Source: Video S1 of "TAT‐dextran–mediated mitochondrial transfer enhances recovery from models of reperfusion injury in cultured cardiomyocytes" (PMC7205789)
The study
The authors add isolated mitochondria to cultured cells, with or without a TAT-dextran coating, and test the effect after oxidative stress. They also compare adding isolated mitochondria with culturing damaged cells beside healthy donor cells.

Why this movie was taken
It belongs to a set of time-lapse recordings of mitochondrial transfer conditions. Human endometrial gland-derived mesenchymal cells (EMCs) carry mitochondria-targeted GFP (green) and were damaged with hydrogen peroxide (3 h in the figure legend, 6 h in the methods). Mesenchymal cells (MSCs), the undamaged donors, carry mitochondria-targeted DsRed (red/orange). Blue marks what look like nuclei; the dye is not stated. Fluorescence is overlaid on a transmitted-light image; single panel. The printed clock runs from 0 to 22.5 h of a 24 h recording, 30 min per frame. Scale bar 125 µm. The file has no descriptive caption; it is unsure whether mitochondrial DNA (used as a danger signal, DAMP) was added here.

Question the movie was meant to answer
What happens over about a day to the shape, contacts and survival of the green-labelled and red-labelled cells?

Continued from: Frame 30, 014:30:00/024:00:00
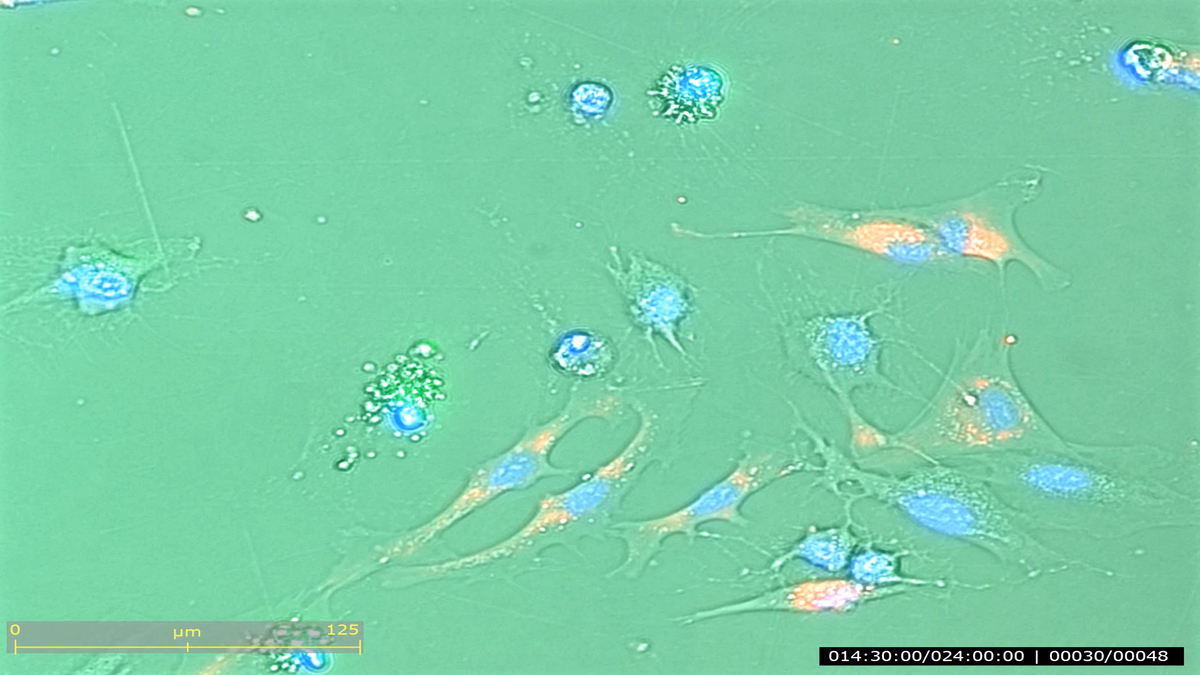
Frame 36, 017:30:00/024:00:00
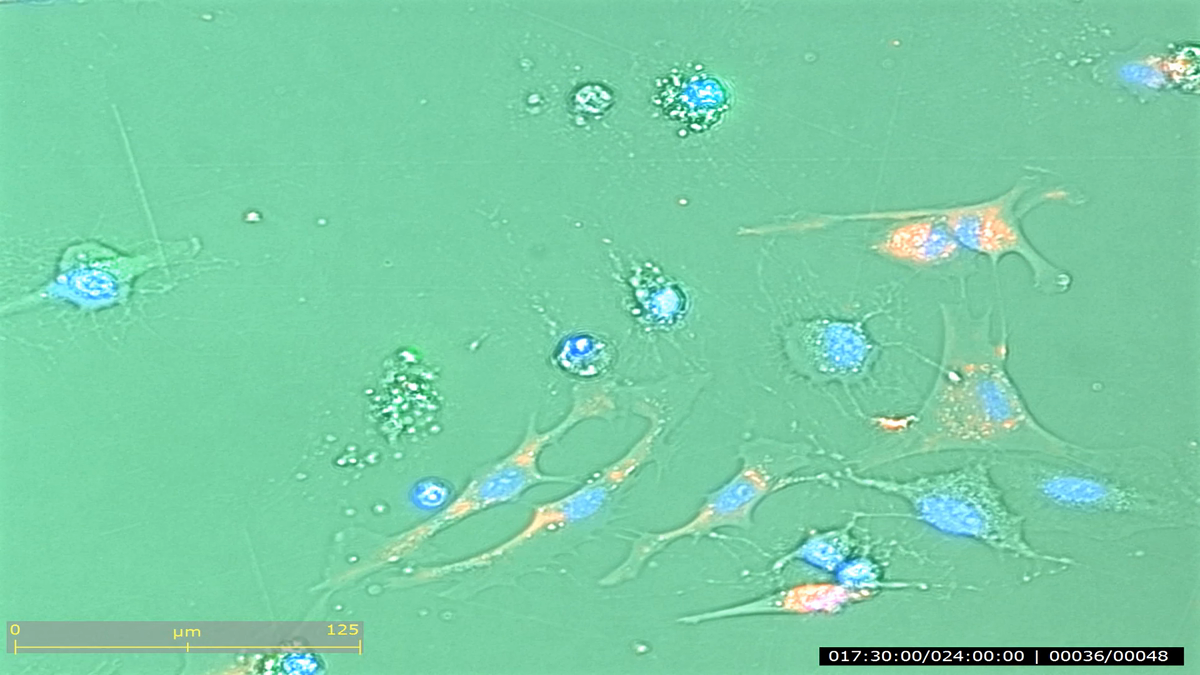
The contracted GFP-lineage cell above the paired central donors has now collapsed. It tightened by 15.5 h, blebbed by 16 h and has not respread, so its earlier withdrawal did lead toward death. The older corpses are decaying: one near the top has lost most of its nuclear signal, probably through DNA breakdown or dye leakage. In the last hour, the nucleus-bearing part of another broke from its blebs and now lies about 30-35 µm away, beside a donor. At the upper edge, the DsRed-bearing cell crept across the blebbed remnant there and spread a lamella beyond it by 16 h. Its DsRed mitochondria now overlap the remnant, which could be crawling over it or the start of engulfment.

The detached DsRed-bearing fragment stayed joined to its GFP-lineage neighbour until 16 h. By 16.5 h it had balled up about 15 µm away, leaving only thin strands, and it is now a shrunken, refractile shard, probably degenerating without a nucleus. The neighbour survives with no DsRed around its nucleus, so delivery by this fragment looks unlikely; its separate thin process to the spindle donor also persists without visible DsRed.

The large GFP-lineage cell nearby drew in its lamella during the last half hour but keeps an intact nucleus. The upper trailing donor pulled up against its partner, while the spindle donor broadened toward them.

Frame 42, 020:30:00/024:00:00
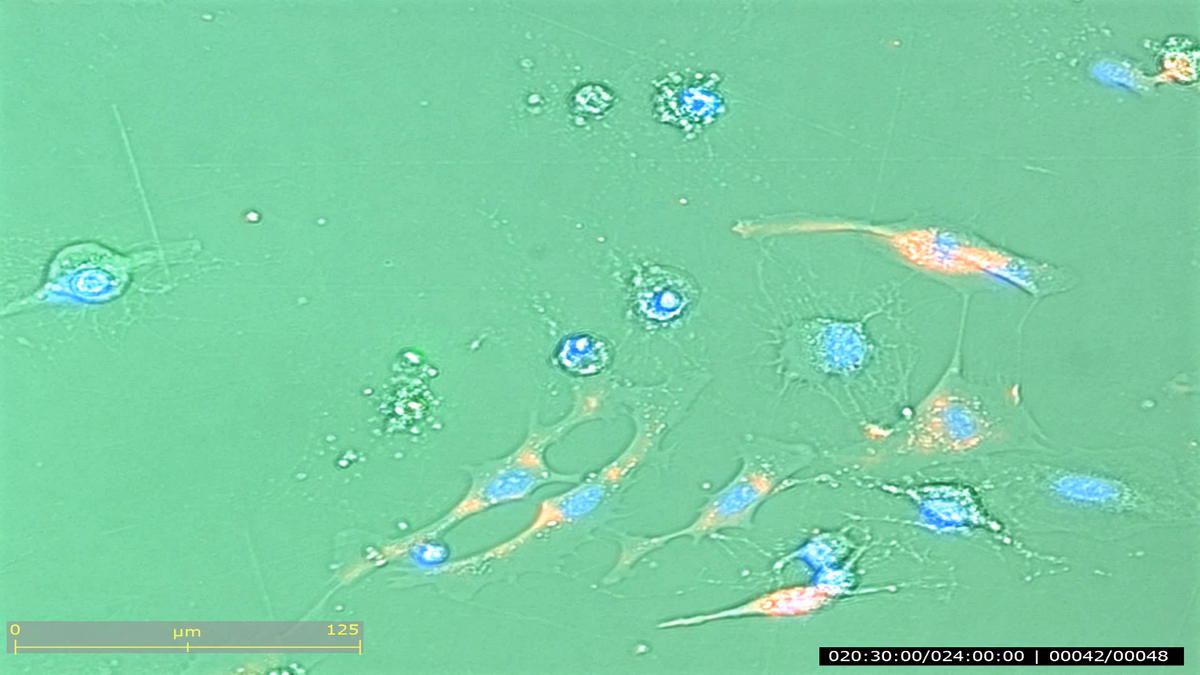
The living GFP-lineage cells are still contracting, and the large one beside the spindle donor is now the one most at risk. Its body thickened by 18 h and tightened further by 19 h, leaving beaded arms, probably retraction fibres under tension. Its nucleus has become smaller but not clearly fragmented, and it hasn't blebbed, so this slow retraction is not yet definite death. The corpse above the paired donors lost most of its blebs as its nuclear signal condensed, consistent with late apoptosis.

The loose nucleus-bearing corpse fragment moved a further 20-30 µm by 18.5 h and then stayed against the paired donors' processes. Drift followed by sticking is likely, and engulfment isn't visible. A detached round body with a nuclear cap also appeared among the attached cells at 18.5 h and was gone by 19 h, so dead cells do float freely here.

At the upper edge, the DsRed signal has gathered into a compact cluster in the blebbed remnant, while the neighbouring intact nucleus has drawn away on a thin stalk. This may be engulfment, simple overlap or injury to that DsRed-bearing cell.

The spindle donor narrowed its broad upward lamella to a thin strand by 19 h, still reaching the upper donors, while its nucleus moved about 15 µm away. This origin favours a retraction fibre over a newly extended nanotube; no DsRed is seen crossing it. The upper donors realigned into one slender pair and remain motile.

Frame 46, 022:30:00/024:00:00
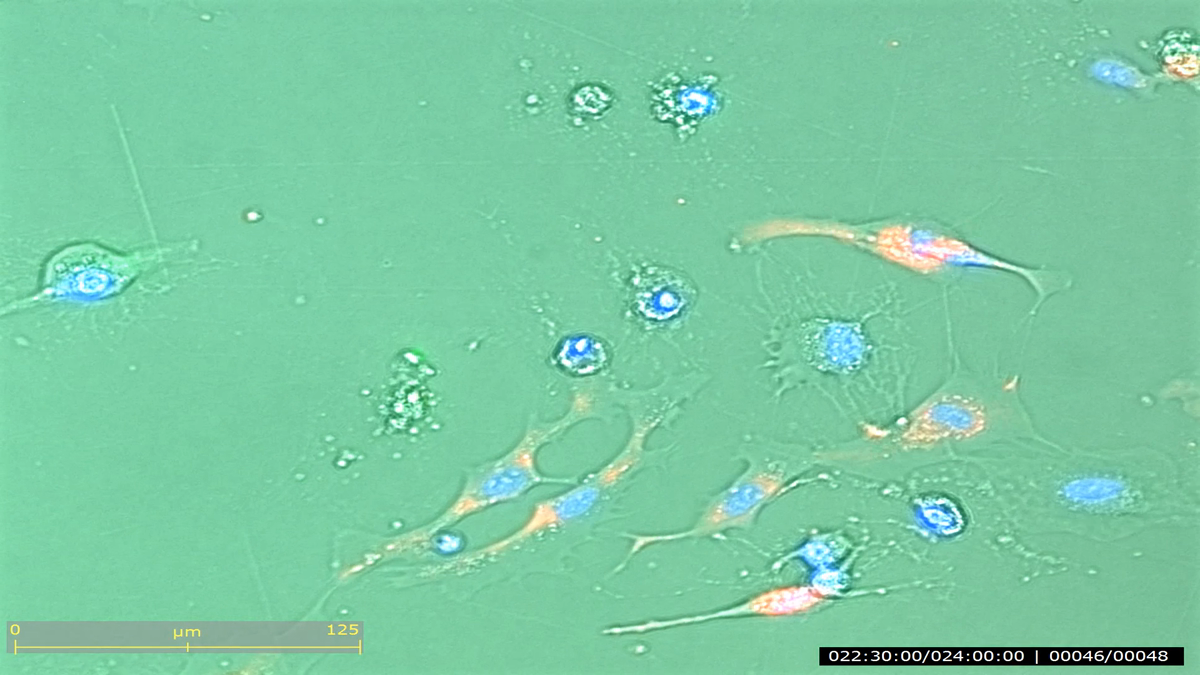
The large GFP-lineage cell beside the spindle donor has now died, or nearly so: its slow contraction ended in abrupt detachment. Within half an hour, by 21 h, it lost its beaded arms and rounded into a smooth sphere with the nucleus pushed to one side, leaving beads behind on the substrate. By 21:30 it had shrunk around a compact nucleus, and it hasn't respread. Its adhesions probably failed under actomyosin tension; with no bleb cluster, apoptosis is less certain than for earlier losses. It lay close to donors, so proximity again didn't rescue it.

The long-compacted pair remains attached, while the donor beside it extended its process by about 20 µm. The upper donors put out a side branch at 21:30 and withdrew it, and their front narrowed to a stalk with a fan-shaped tip. The strand from the spindle donor persists without visible DsRed. The small corpse shifted into the gap between the paired donors, arguing against firm attachment or engulfment.

At the upper edge, an intact nucleus with little DsRed around it is joined by a thin stalk to a blebbed mass that holds the DsRed. That cell's fate, and whether it has taken in the corpse, cannot be read from overlaid signals. The donors followed throughout survive, and no transfer into a living GFP-lineage cell is convincing.

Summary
Injured EMCs and undamaged MSC donors began as attached, spread neighbours. Donors migrated by protruding at one end and releasing adhesions at the other, repeatedly gaining and losing contacts; their DsRed mitochondria stayed mostly near the nucleus. Until about 7.5 h, GFP-lineage cells contracted or changed shape without clear death, and the topmost EMC re-elongated. From 8 h they collapsed one by one: the upper EMC by 8 h, others by 8.5, 9.5 and 10 h, then by 12.5, 13.5 and 16 h. The 10 h cell partly recovered, then rounded again. Most collapses brought abrupt shrinkage and blebbing, and some nuclei later condensed or faded, which suggests apoptosis, probably from delayed peroxide damage. A large cell instead contracted slowly and detached by 21 h. A few GFP-lineage cells survived, some spread, some contracted; one kept a thin process on the spindle donor for many hours. The donors followed throughout remained attached, and most kept moving. At the upper edge, a DsRed-bearing cell crossed a corpse from about 14.5 h, and its DsRed ended within the blebbed mass, so its fate is uncertain. Donors also left DsRed-bearing remnants, without visible uptake.

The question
Over 22.5 h, about eight GFP-lineage cells collapsed, while no donor clearly died. The 0 and 4 h frames show attached cells making contacts; 10 and 14.5 h show blebbed corpses beside intact donors; 22.5 h shows condensed remnants, surviving donors and a few living GFP-lineage cells. Contact or proximity did not guarantee rescue. The movie therefore answers shape, contacts and survival clearly for this small field, but only partly explains them. Without damaged cells cultured alone, it cannot show whether donors helped, harmed or did nothing. Weak GFP leaves some identities uncertain, no transfer into a living cell was convincing, and any added mitochondrial DNA remains unknown.

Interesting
First, early contraction predicted death poorly: a compact pair stayed attached throughout, while several spread cells collapsed within 30 minutes. Contraction may be a survivable stress state, with death set by a separate threshold. I am confident of the pattern, not the cause; caspase and membrane-potential reporters with ROCK inhibition could test it.

Second, a migrating donor left a DsRed-bearing fragment by 10:30 that became joined to a living GFP-lineage cell by an arm, then balled up by 16:30 and degenerated. No DsRed appeared around that cell's nucleus. Migrating cells elsewhere discard damaged mitochondria in migrasomes on retraction fibres (PMC9023195), so migration may shed mitochondria without delivering them. Shedding is fairly certain, functional mitochondria are not; potential dyes and confocal imaging of neighbours would help.

Third, deaths were staggered over about 13 h, and the clear ones were confined to GFP-lineage cells. Uneven peroxide damage is likely, but greater sensitivity of this cell type, or light and dye toxicity, is possible. The selectivity is only moderately certain given few cells: in a companion recording (Video S2, condition not stated) a DsRed-bearing cell also collapsed into blebs, between 13.5 and 15.5 h. Compare undamaged EMCs, damaged EMCs alone and unilluminated wells.

